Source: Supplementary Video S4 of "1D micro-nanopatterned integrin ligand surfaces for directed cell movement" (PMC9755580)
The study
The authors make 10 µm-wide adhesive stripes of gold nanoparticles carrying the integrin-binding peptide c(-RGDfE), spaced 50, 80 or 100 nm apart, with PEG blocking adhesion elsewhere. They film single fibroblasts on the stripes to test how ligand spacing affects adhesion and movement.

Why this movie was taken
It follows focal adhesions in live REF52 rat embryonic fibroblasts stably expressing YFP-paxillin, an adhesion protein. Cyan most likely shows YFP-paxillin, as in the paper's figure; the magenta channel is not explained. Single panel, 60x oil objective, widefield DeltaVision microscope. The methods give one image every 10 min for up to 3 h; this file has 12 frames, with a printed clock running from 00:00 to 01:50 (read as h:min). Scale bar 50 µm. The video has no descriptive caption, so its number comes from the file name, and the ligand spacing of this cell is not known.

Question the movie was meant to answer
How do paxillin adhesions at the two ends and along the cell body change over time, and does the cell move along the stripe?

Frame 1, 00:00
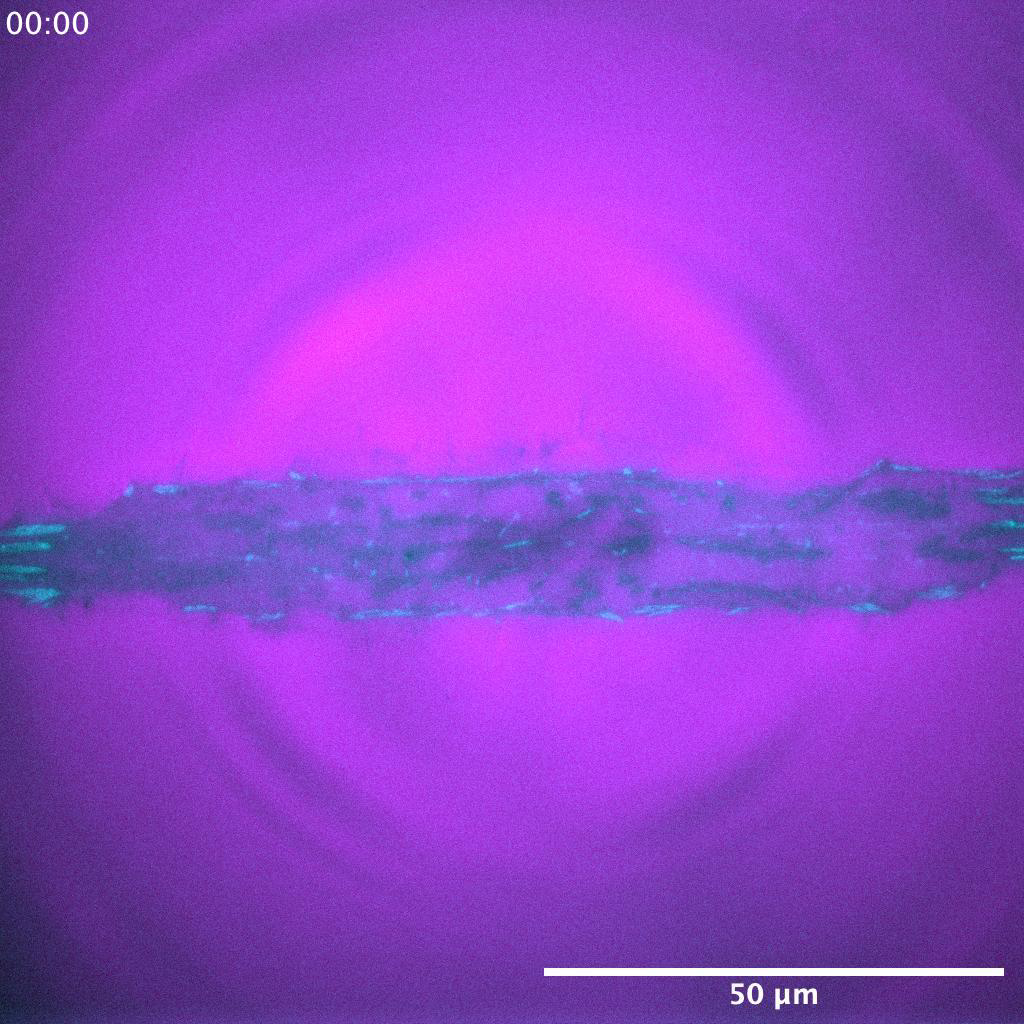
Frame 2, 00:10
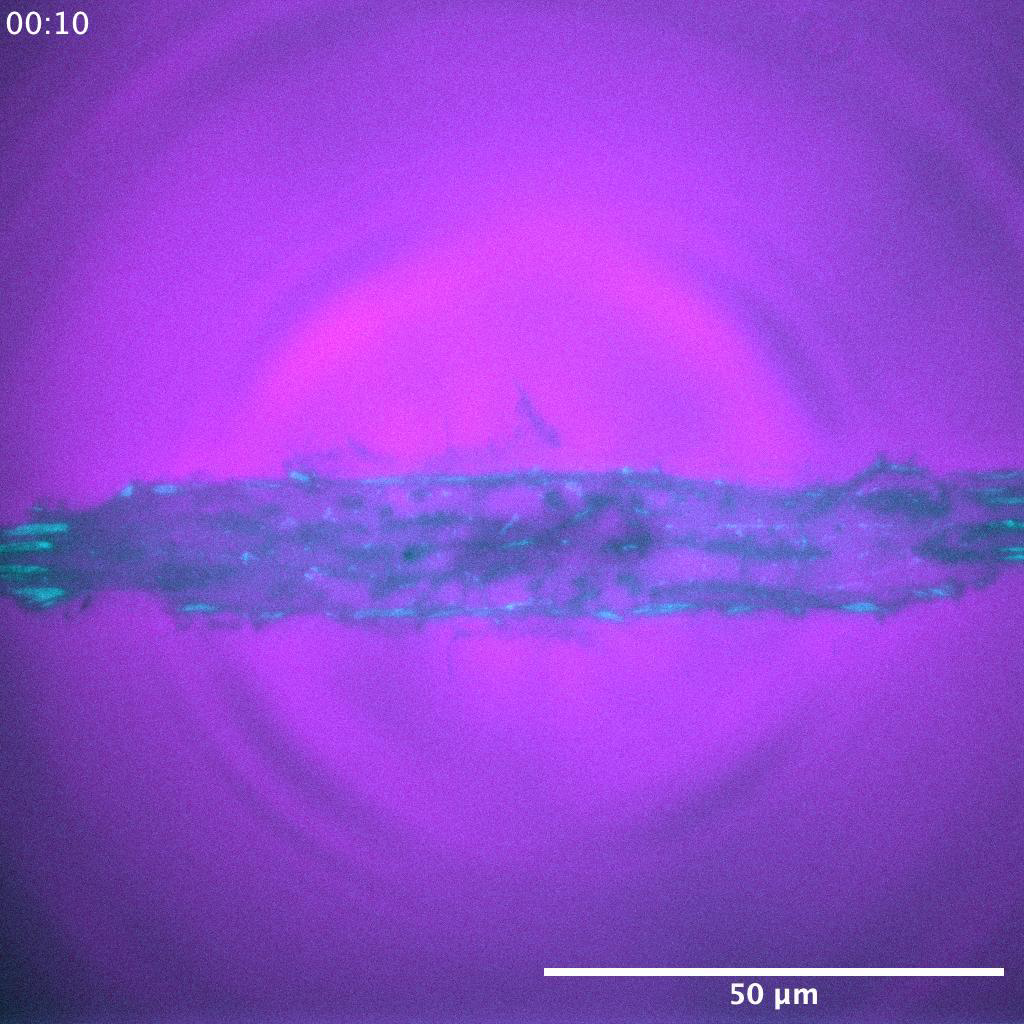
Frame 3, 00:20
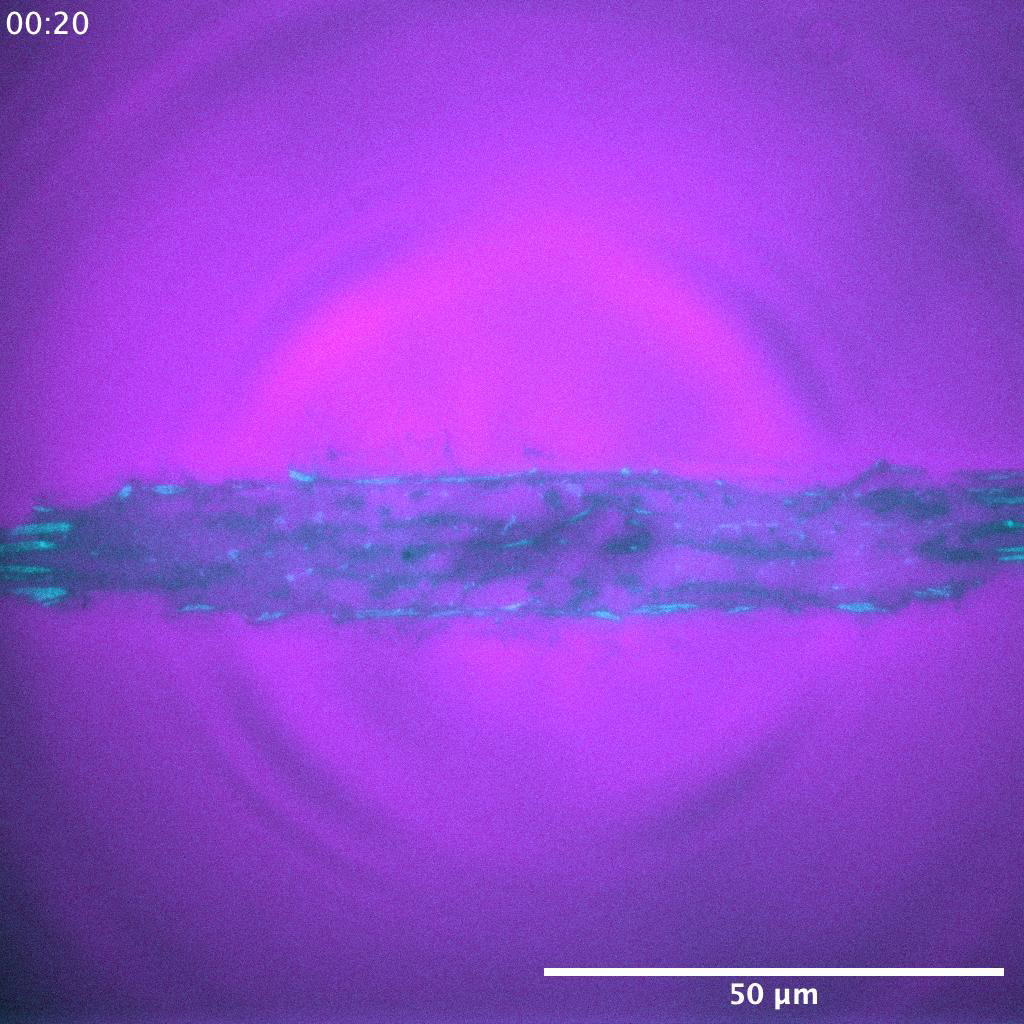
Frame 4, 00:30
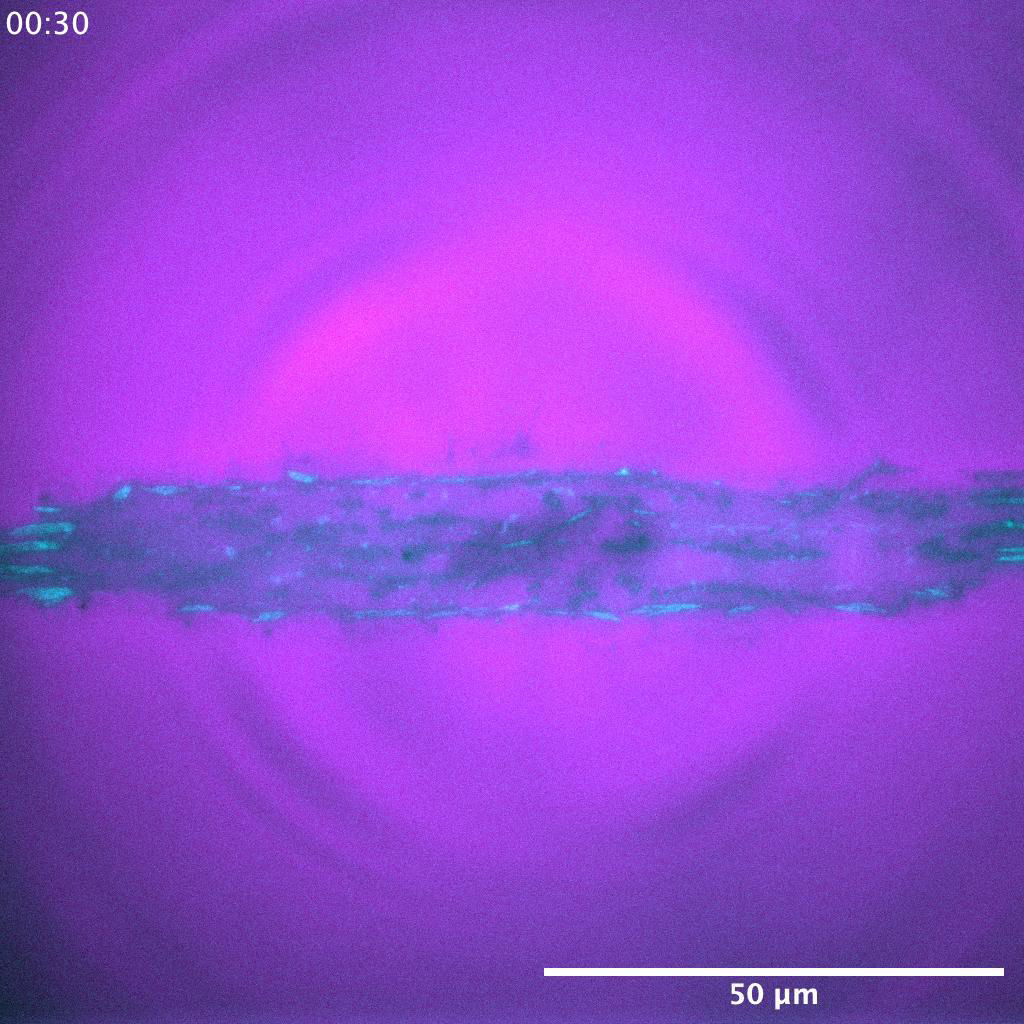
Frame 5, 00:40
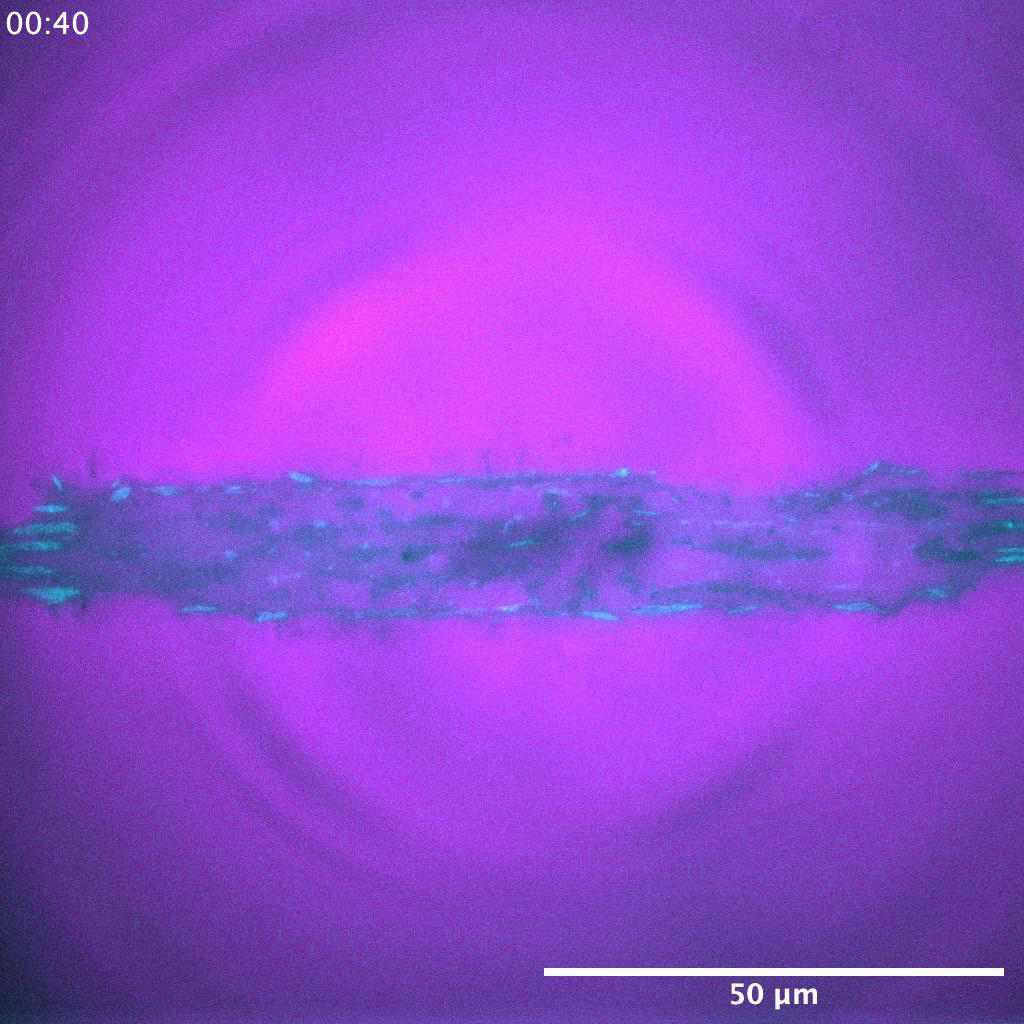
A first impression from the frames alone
Small ventral contacts and left end plaques move in opposite directions, suggesting a convergence zone behind the left end. Seen, per frame-by-frame tracking in the notes: several dots under the left half move about 2-4 µm toward the left end, dots near the right end move inward, which is the same absolute direction, and central ones stay put. Left plaques move the other way, toward the body. The two populations therefore approach each other behind the left end. Inference: the ventral actin network may carry small contacts toward a contractile convergence zone near the left end, and the cell may have a hidden polarity although it does not migrate. Ten-minute sampling makes dot identity uncertain, so a false match is a real risk.

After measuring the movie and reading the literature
Small adhesion dots drift toward a retreating end
In one rat fibroblast on a narrow adhesive stripe, 5 of 12 tracked small paxillin dots under the left half crept about 3-5 µm toward the left end in under two hours, while large adhesions at that end slid 2-4 µm the other way and faded.

What is missing comes first: actin was not filmed, only one cell could be tracked, the movie ends before any travel, and the leftward majority in the left half is not significant by a sign test (5 against 1, p = 0.22). No convergence zone or polarity is therefore shown.

What is seen is nevertheless real. A fibroblast on a stripe is anchored by large plaques at each end and carries small paxillin dots beneath its body. The lowest left plaque shifts whole, by about 4 µm toward the body, and a second by about 2.3 µm. Meanwhile, of 12 tracked left-half dots, five move 2.8-5.3 µm toward the left end, one moves 1.2 µm away, and six move under 1 µm. Across the cell, nine smooth movers were found against 0-2 when frame order was shuffled. The reflection image moves at most 0.3 µm, so drift is excluded for these motions. All seven right-side tracks have a leftward, inward sign, though only two exceed 1 µm. The middle is mostly still.

The cause is open. Static dots lie beside moving ones, and the gap between the two groups holds almost no trackable dots, so the meeting zone is inferred from its two sides. Independent sliding along separate fibres fits at least as well as one common flow, and better where neighbours disagree. The left end loses about 32% of its adhesion signal, but the mid edge loses 21%, so only part of that is specific to the end. Three cruder velocity methods were swamped by noise.

Moving dots are brighter in reflection than static ones (p = 0.004), a hint that they are not tight contacts; video compression or location could also produce it.

No repeat was obtained. Two of three cells in Video5 were tested over short stable stretches and showed nothing above shuffled counts; that is too weak to count as absence.

The paper describes adhesion competition between ends and stick-slip, and plots only front and rear for three other cells; Figure 6 is fixed cells. Inward sliding and fading of weakened adhesions is known, as are small adhesions on short fibres beneath the nucleus. Older work on convergence zones and sliding adhesions could not be reached. What remains is the outward drift of five dots in one cell: a modest case of a known kind. Filming at 15-30 s with an actin label, in a wider field and until the cell moves, would decide.

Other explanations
1. Independent sliding along separate fibres, no common flow: about 0.5, the leading mechanism. For: moving, static and one reversed dot side by side. Against: nothing direct; no actin label.
2. Moving dots are not tight substrate contacts (fibrillar-type adhesions or cortex-borne structures): about 0.35, can coexist with 1. For: ten movers are brighter in reflection than 14 static dots (p = 0.004; green intensity similar, p = 0.28), while plaques are dark. Against: colour compression may leak dot brightness into red, static dots lie in darker areas, and one mover (638) is dark.
3. Symmetric flow with two zones: about 0.1. For: x 667. Against: it stops after 50 min, and 638 mostly lengthens.
4. False matching or blinking in place: about 0.07. Against: 9 smooth movers vs 0-2 shuffled.
5. Drift: under 0.02 for the large motions; pattern moves at most 0.3 µm.
6. A neighbouring cell at the left affecting the end: possible, untested; a dark band enters there.

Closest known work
Nearest opened: PMC11217342 (in passages): weakened focal adhesions slide centripetally and fade under myosin pull. Same as the left plaques; differs in being induced and taking about 10 min. Left as new: only the outward drift of 5 of 12 ventral dots under the fading half, in one cell.
PMC8007706 (in passages): beta3-integrin adhesions slide inward with retrograde actin flow when binding is weakened; one direction.
PMC7877910 (in passages): short cortical stress fibres with small adhesions at both ends form under the nucleus; could explain streaking dots. Outward drift not seen in passages read.
PMC9755580 (source, in passages): end competition and stick-slip; not dot motion.
PMC4714978 (abstract only): arcs flow centripetally and fuse.
Not opened: Hennig 2020, Ron 2020 (cited by the source). From memory, leads only: actin convergence zones, centripetal fibrillar-adhesion translocation, sliding adhesions in stationary fibroblasts; the searches (20-23, 25-27, 29-31) did not return them, so novelty against them is untested.

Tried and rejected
Nearest-neighbour tracking, windowed cross-correlation (unstable between lags, not cleanly reversed with time) and line detection were noise-limited, so conclusions rest on the tracks of checks. A symmetric two-zone reading of the kymographs was dropped: only one dot clearly moved right. The reflection-shift test in a check ended in an error and was redone in a check. No repeat was obtained in Video5. A shuffled test restricted to left-half leftward dots was not run.

